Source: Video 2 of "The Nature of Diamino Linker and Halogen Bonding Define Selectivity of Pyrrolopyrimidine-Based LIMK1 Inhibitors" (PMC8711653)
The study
The authors make analogues of a known inhibitor of the LIM-domain kinases LIMK1 and LIMK2, which phosphorylate cofilin and so regulate actin. They test them in kinase assays, in a cell scratch assay and by docking.

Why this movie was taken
It is one of the scratch-assay recordings. Confluent C6 cells (rat glioma line) in a 24-well plate were scratched down the middle of the well to leave an artificial wound, and inhibitors were added directly before imaging. The series covers untreated cells and compounds 1 and 22-26; the file has no descriptive caption, so which condition this movie shows is not known. Single panel, phase contrast, x10 objective, no fluorescent marker; grey levels show cell outlines only. The gap lies between cell sheets at left and right. The methods give one image every 10 min for 24 h at 37°C, 5% CO2; the exact time span of this file is not stated. No scale bar.

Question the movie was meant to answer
How do the cells at the wound edges behave over time under this condition, and does the gap change?

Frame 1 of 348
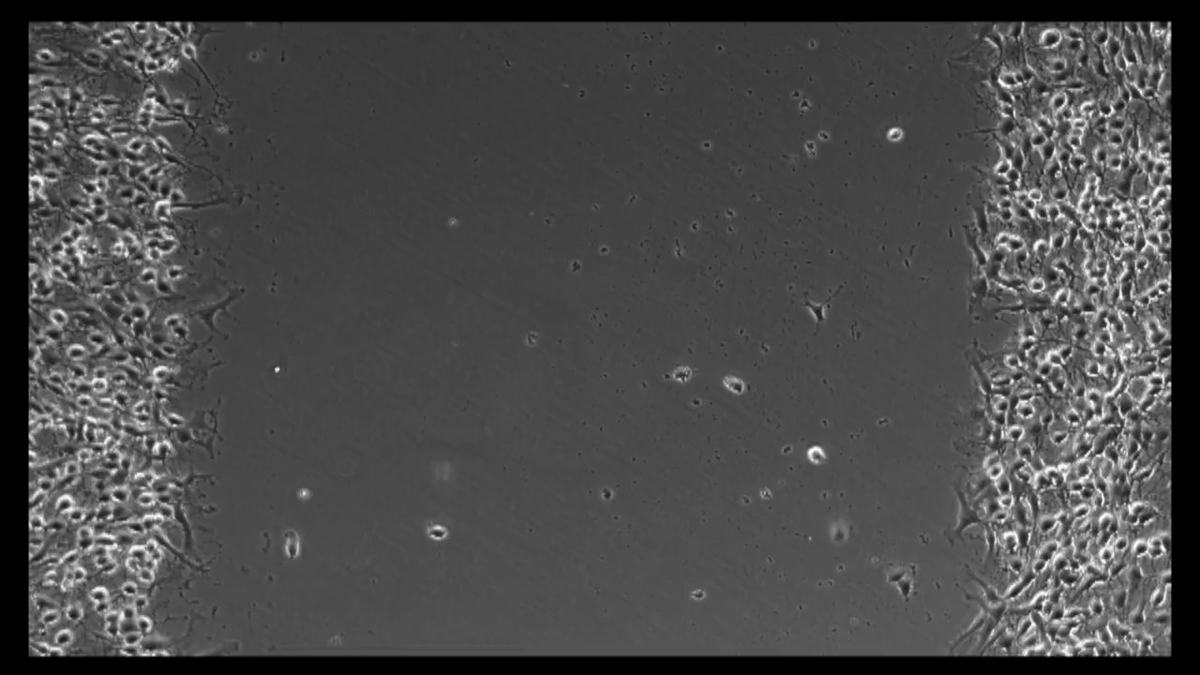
Two sheets of C6 glioma cells face each other across a strip of dish that the scratch has just stripped bare. C6 cells are glia-like and only loosely bound to their neighbours, so in other work they tend to fill such gaps partly as individuals rather than as a tight epithelial front. To crawl, a cell polymerises actin at its leading edge, grips the substrate, and pulls its body forward. Cofilin severs and recycles old filaments, and LIMK1/2 switch it off by phosphorylation. Because movement needs cofilin to cycle on and off, blocking LIMK could slow migration by disturbing filament turnover, though whether an inhibitor is present here is unknown.

At this starting point the wound is wide open. Behind each margin the cells are crowded, many of them compact and phase-bright, whereas some edge cells are already flat and dark, with broad or forked processes reaching into the space; one sends out a long straight extension with a widened tip. These may be early protrusions, or cells stretched by the scratch; a single frame cannot tell. Scattered in the gap are a few rounded cells, probably dislodged, at least two angular attached ones, and small fragments probably left by torn cells.

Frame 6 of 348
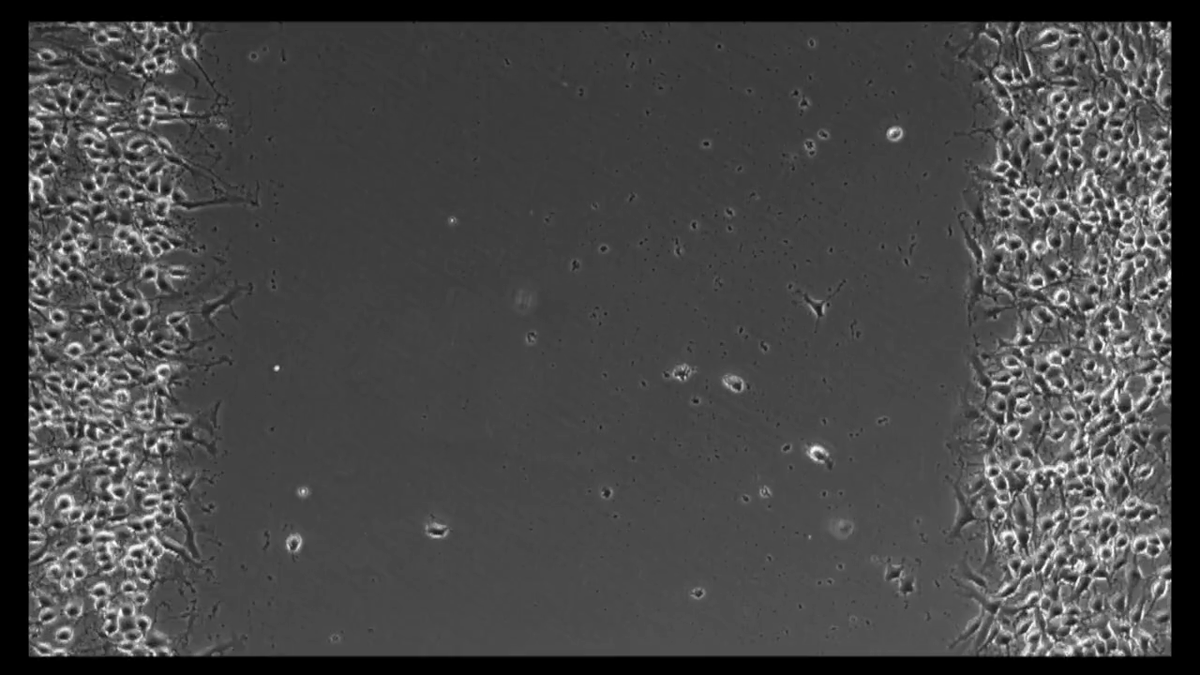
The edge cells are probing the bare dish before their bodies move in. On the left margin, the long straight process has lengthened and its tip has gone further into the gap, while a branched neighbour below has also pushed an arm outward. This growth supports reading those two extensions as active protrusions rather than cells merely stretched by the scratch. Actin polymerisation probably drives the tips forward, with new adhesions holding them, but phase contrast cannot show either. The right margin changes less, and neither sheet has clearly advanced.

Isolated cells are active too: the angular one lengthens its thin arms, and a rounded cell below it begins to elongate, probably regaining its grip on the dish. Such responses without neighbours fit C6 cells' loosely social migration. Repeated frames suggest that only two imaging steps, about 20 minutes, have passed, too early to judge closure or an inhibitor effect.

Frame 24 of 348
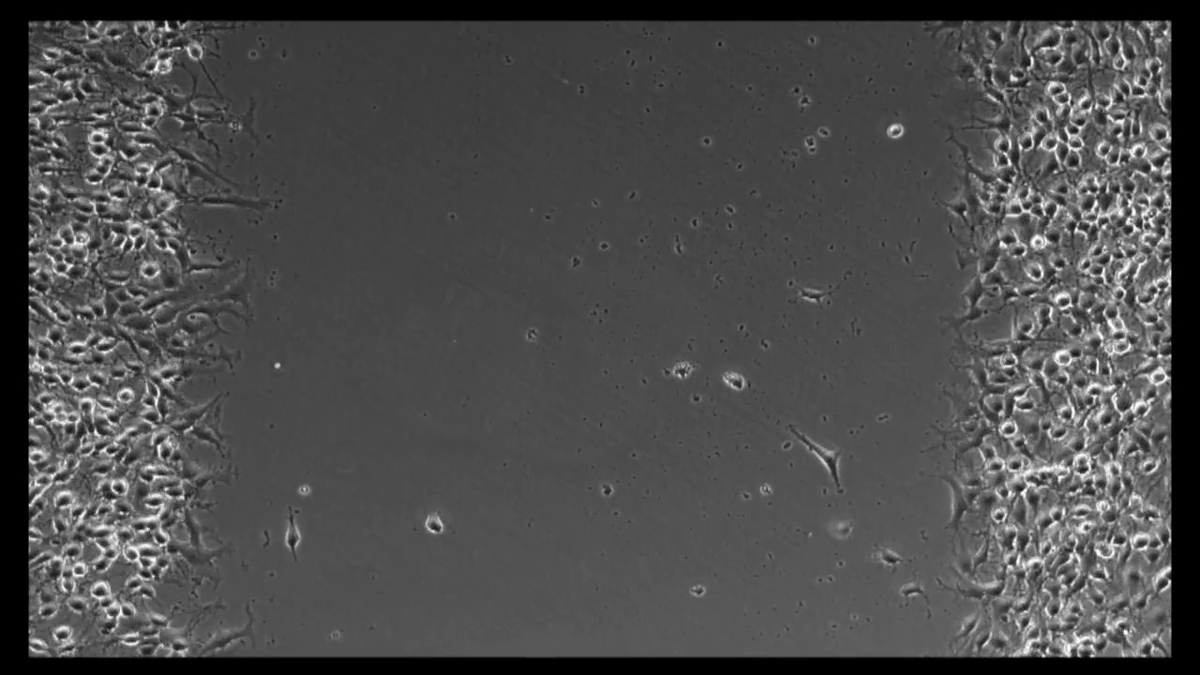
Both edges are now moving from probing to spreading. On the left, cells behind the branched leader lengthen and flatten toward the gap; its tip gains little, so bodies and followers are catching up with a front that probably already has adhesions. The long straight process still creeps outward. The right margin, quiet earlier, now also sends forked arms into the space. The flattened cells remain separate fingers with bare dish between them, and the gap has narrowed only slightly.

Without neighbours, the rounded cell noted before stretches into a long polarised form, and another near the left sheet becomes a two-ended spindle, mostly early in the interval, so regaining grip is quick. The angular cell instead pulls in its arms and becomes compact, showing that protrusions are reversible; actomyosin contraction probably helps. A few other cells stay round. Spreading and retraction both work here, but without a control this cannot reveal whether LIMK is inhibited.

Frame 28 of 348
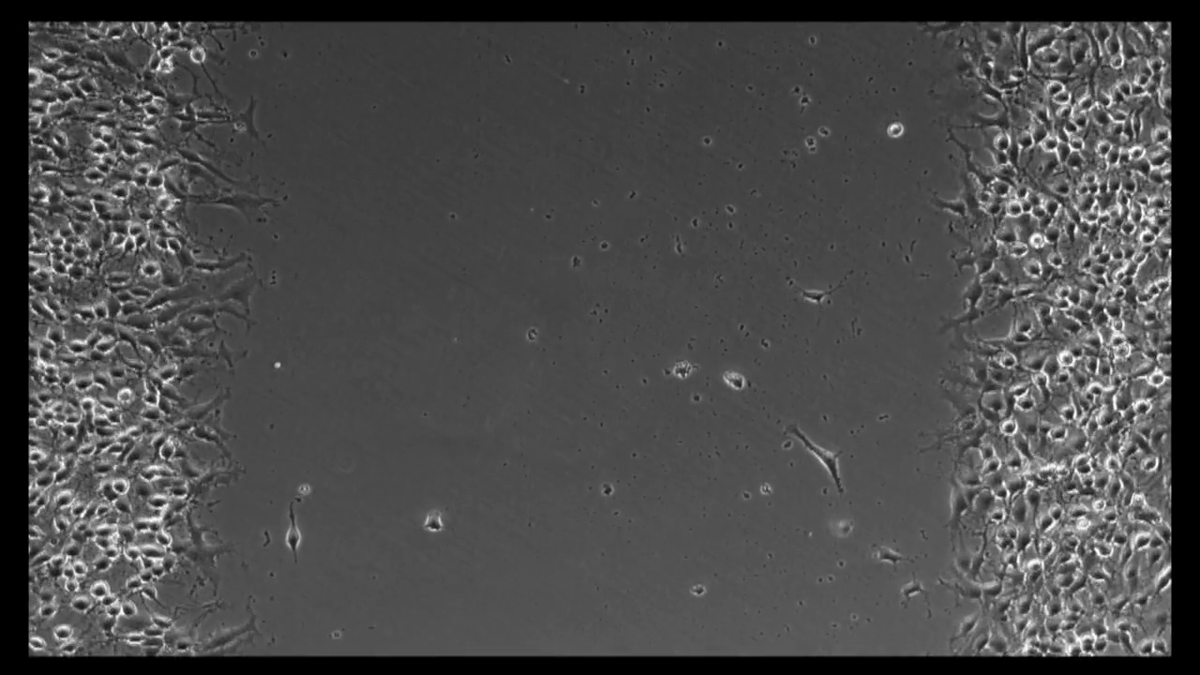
The leading cells widen protrusions they have already anchored, before moving their bodies. On the left margin, the long straight process barely extends at its tip but flattens from a thick rod into a broad, thin wedge. The rounded, bright cell at its base stays where it is, so this looks like a lamella spreading sideways from a held process, probably by actin assembly, rather than the body flowing in. Above it, a cell at the front spreads into a distinct dark, multi-armed shape.

The right margin is mixed: a forked cell in its upper part reaches slightly further out, while lower down a curved edge cell draws in its upper tip early in the interval. Local gains and losses like these leave the gap almost unchanged.

In the gap, a compact cell near the left sheet puts out short feet, probably beginning to spread, and the spindle cell lengthens its upper process. Repeated images suggest only about two imaging steps, so the slow net advance says nothing yet about LIMK inhibition.

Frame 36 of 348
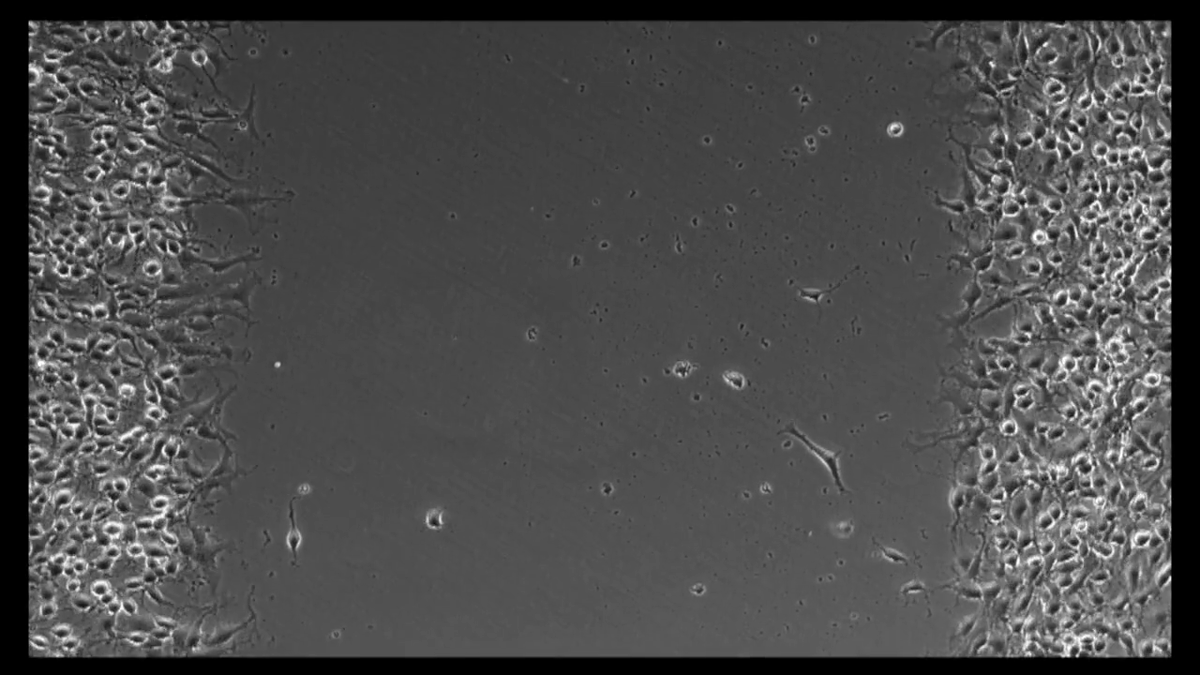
Both margins keep gaining ground through individual leaders, by spreading already extended cells and sending out new arms. On the left, the branched leader's tip creeps forward again while its flattened body widens, and a cell lower down reaches further into the bare dish. On the right, a lower group first puts out thin, faint extensions; some then become thicker, more distinct arms as the cells probably reinforce them with actin and move cytoplasm in. Just behind that margin, a long cell straightens along a small bare pocket, suggesting tension between its anchored ends.

The isolated cells are less consistent. The compact cell near the left sheet draws its feet in late and rounds up, so the spreading I suggested earlier did not hold; its adhesions were probably too weak. Near the right sheet, a small cell grows a pointed process. The gap remains almost unchanged after roughly another 30 minutes, because net advance is still small next to its width.

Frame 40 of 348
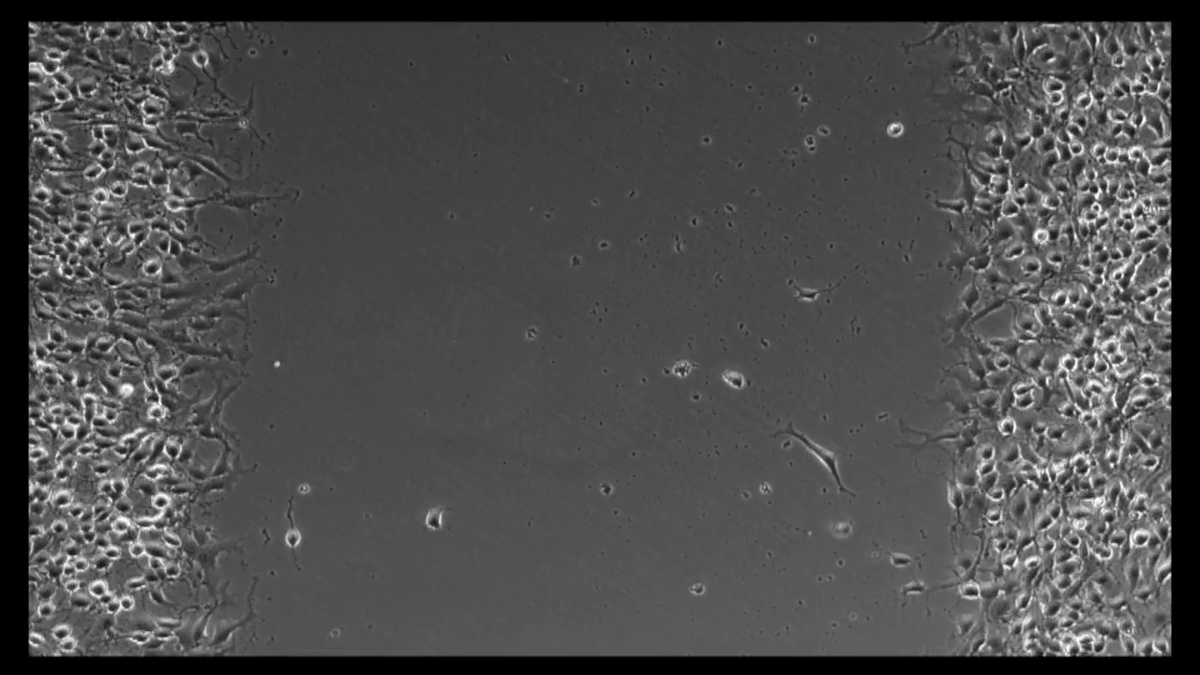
The right margin is extending its strongest arms while other cells let go, so exploration still outpaces whole-cell advance. The lower group's forked arms reach further into the bare dish and spread apart. This supports my view that the earlier faint extensions became working protrusions, probably driven by actin assembly and held by new adhesions. Further down, a thin process from an edge cell reaches toward a small isolated cell, though contact is not certain.

Among the isolated cells, the long polarised one stretches at both ends, which spreads it without carrying it clearly either way. The small cell near the right sheet loses its pointed process early and shifts its body slightly toward the sheet, so that process did not lead it into the gap. Late in the interval, the spindle cell near the left sheet rounds its body but keeps thin arms. Its adhesions may be weakening, or it may be preparing to divide; only later frames can tell. The left leaders barely gain, and the gap stays almost unchanged.

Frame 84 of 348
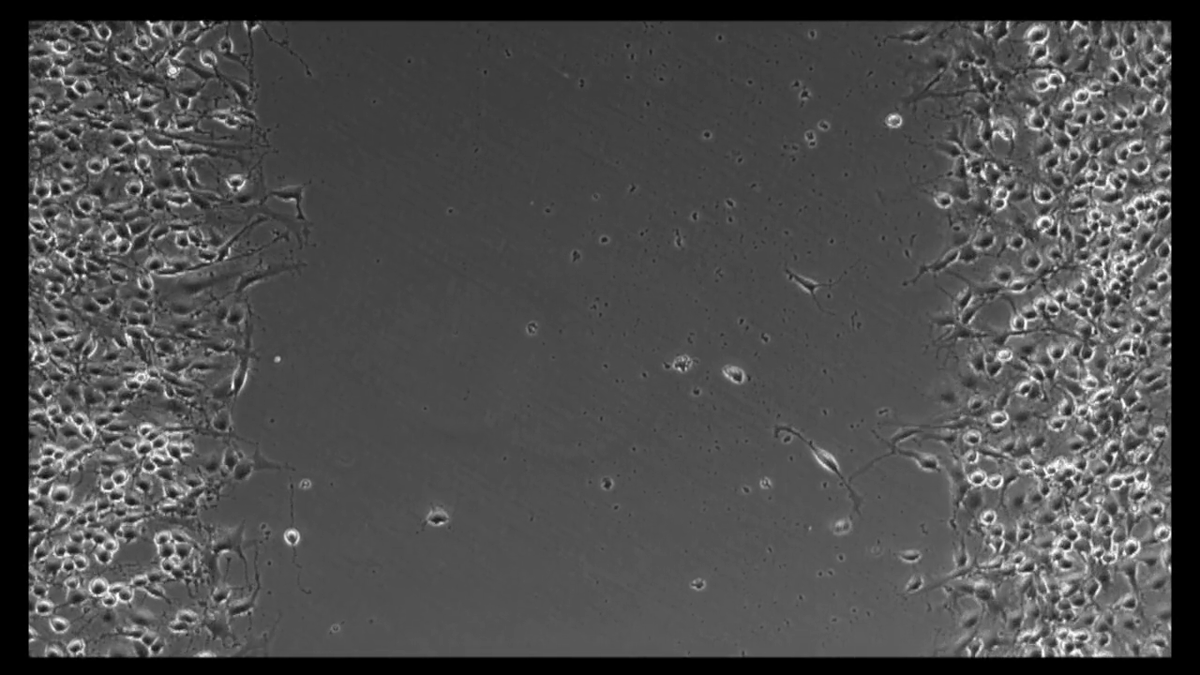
Over about three hours, the margin cells begin turning anchored arms into body movement. In the right sheet's lower group, the arms lengthen first; then two cell bodies slide out along them as spindles, still tethered behind. This is the clearest translocation so far. Actomyosin pulling on firm adhesions could do it, but in other work C6 cells kept their normal speed on open dishes when either myosin II or dynein was blocked and slowed only when both were, so microtubule motors may share the work [PMC3972233].

One arm now reaches the lower tail of the long polarised cell, apparently touching it. On the left, the cell with the long straight process gains little: its tip forks and its body narrows, which makes it the branched leader at this margin. Flat arms from the cells below it, including the one that was branched earlier, reach out almost as far, and small bare pockets behind the margin fill. Another edge cell thickens parallel to the wound, probably under tension between neighbours. Deeper in that sheet, compact cells gather in clusters, through either loss of spreading or division.

The spindle cell stays round without splitting while its lower thread lengthens, so weak adhesion now seems likelier than mitosis. The angular cell spreads again. The gap loses roughly another 7% of its width, which without a control cannot be attributed to LIMK inhibition or its absence.

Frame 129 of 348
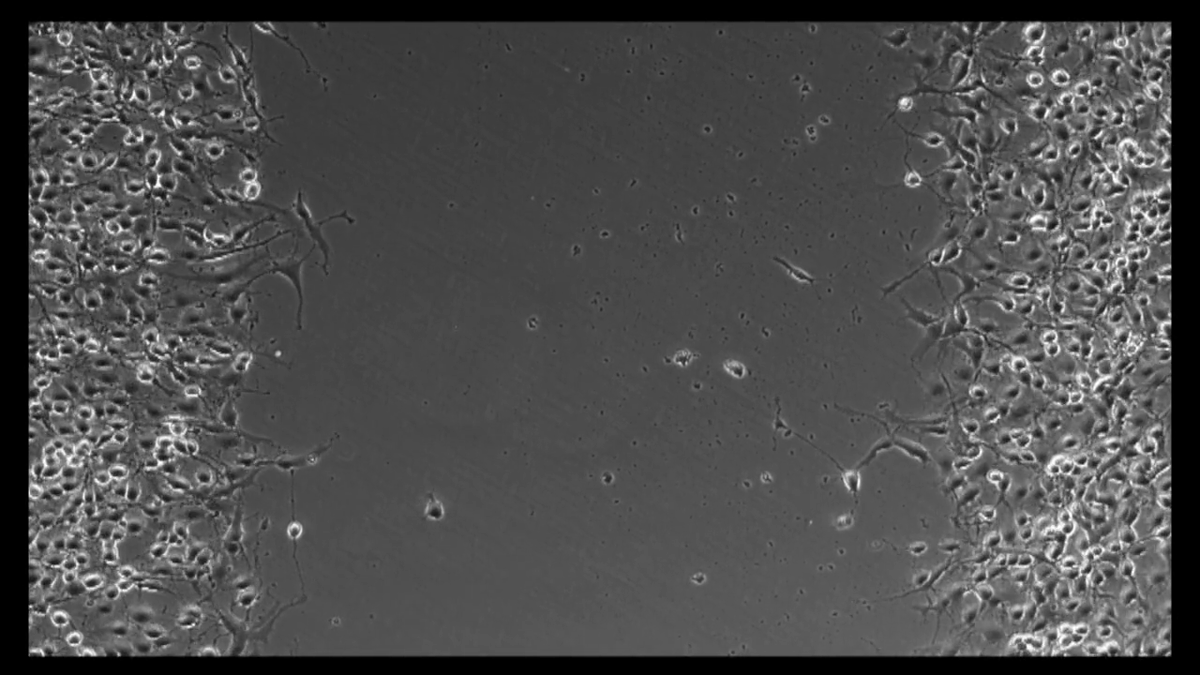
Body translocation now spreads to both margins, and an isolated cell shows the crawling cycle most clearly. The long polarised cell, apparently touching the right sheet's arm, slides its body down its lower process in the first half of the interval, then rounds up beside that arm. It keeps a thin thread to its old upper end. That end does not simply hold on: in the second half it sprouts a short new process, so it is probably a second active front rather than a rear that failed to release. The contact may have steered the body, but one case cannot show that.

On the left, the branched leader slides its body along a broad arm, and the cell below it turns a new arm parallel to the wound. A long thin process from a cell further back in the sheet passes across the branched leader and emerges beyond it, looking like the leader's own outer arm. A lower edge cell shifts its body into its process. The right sheet's star-shaped group spreads forward late, and a rounded cell above elongates, moves outward, then rounds again.

The tethered cell near the left sheet still has not divided, favouring weak adhesion. Some compact clusters behind loosen, so their rounding was at least partly reversible. The gap narrows modestly, through leaders rather than a continuous front.

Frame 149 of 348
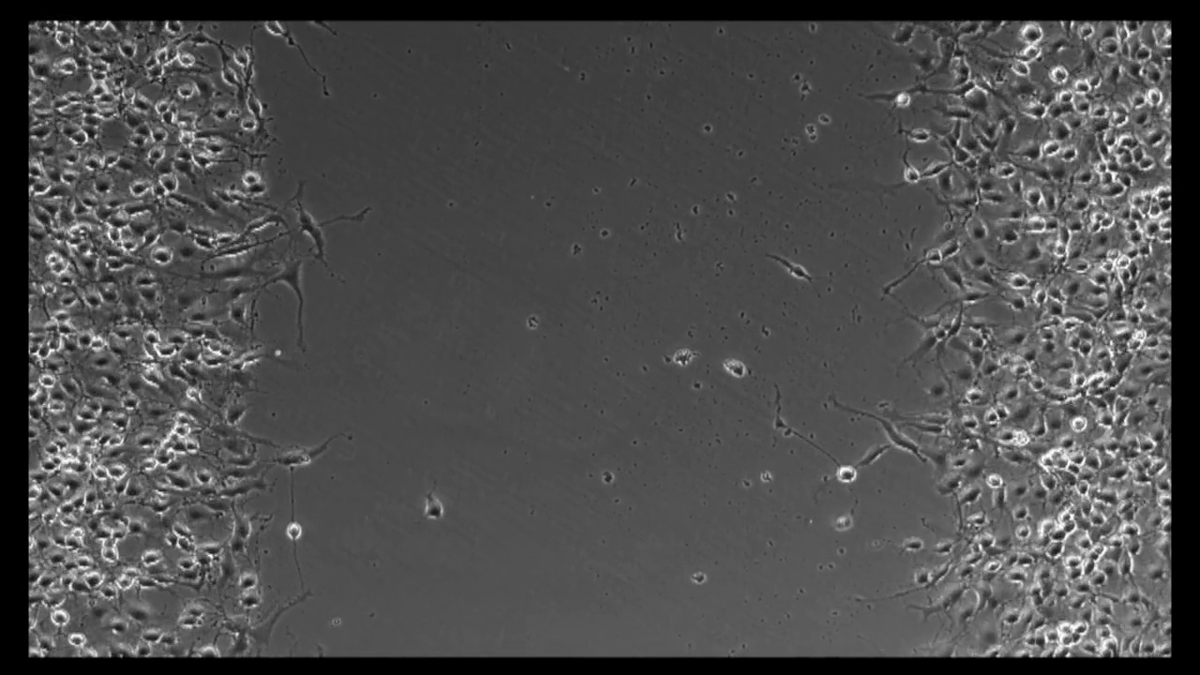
Protrusion, body movement and release are now running out of step, so individual cells gain ground while the margins barely move over about 80 minutes. In the right sheet's lower group, one cell shifts its bulk into the upper arm late in the interval. The thin arm becomes a thick spindle and the old fork is remodelled, as if this cell has committed to one of two competing fronts. The formerly polarised cell beside it is fully round by mid-interval, yet the new process at the far end of its thread keeps lengthening, so rounding of the body does not stop protrusion elsewhere in the same cell.

Just above, the star-shaped group draws in its broad front and one member rounds partly, then flattens again. Its spreading in my last note was therefore not a lasting advance, probably because adhesions failed to mature. Elsewhere on that margin, two cells send thin processes further out.

On the left, the branched leader and the cell below it lengthen their arms while their bodies stay nearly still, and the long process crossing the leader from the cell behind also reaches further. The tethered cell remains round and undivided. Without a control, this stop-and-go cannot be assigned to LIMK inhibition.

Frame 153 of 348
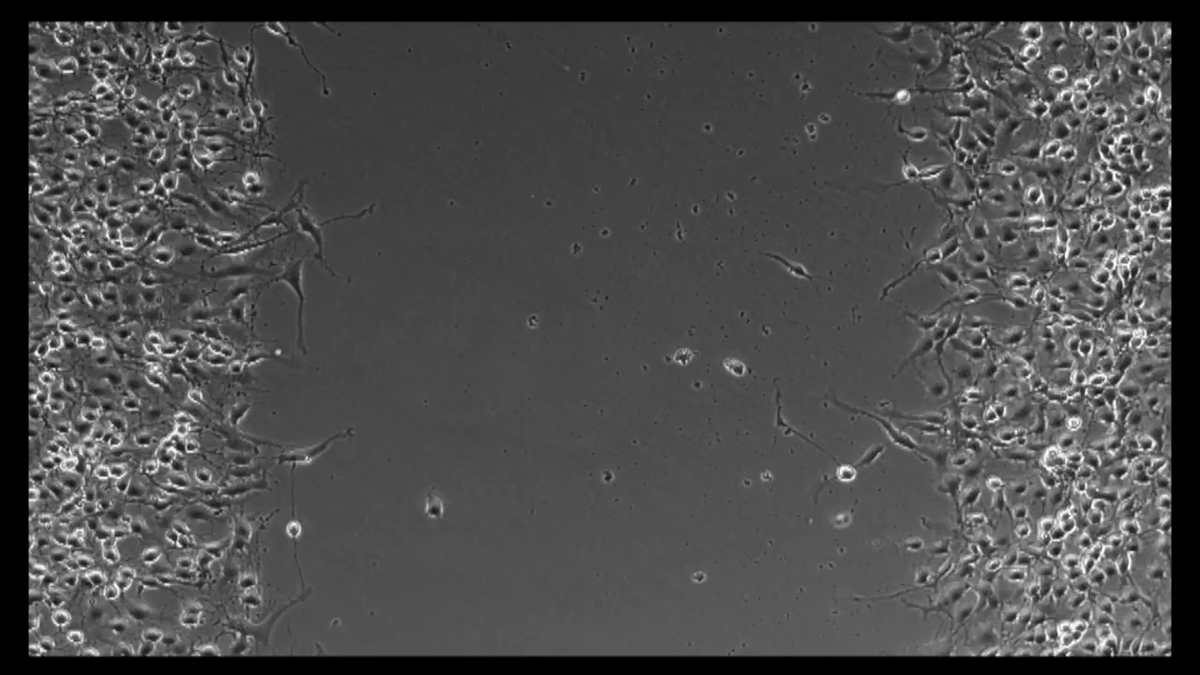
The margins are in a brief holding phase: over about 20 minutes the leaders refine their grip without moving their bodies. In the right sheet's star-shaped group, which I last described as drawing in, a lower arm pushes out again early and then holds. That retreat was therefore temporary, and the group is probably still reassembling actin at its front. Below it, the short spindle beside the rounded cell withdraws its upper end and parts from the larger forked cell, suggesting a weak contact rather than a firm junction.

On the left, the long process that crosses the branched leader gains slightly at its tip, while the leader itself keeps its own arms in place. The lower edge cell lengthens a little along its process.

Deeper in the right sheet, one rounded cell loses its bright outline late while another nearby becomes more compact and bright. Flattening and rounding could explain this, but so could division or detachment; I cannot tell which. The gap is essentially unchanged, which over so short an interval says nothing about LIMK inhibition.

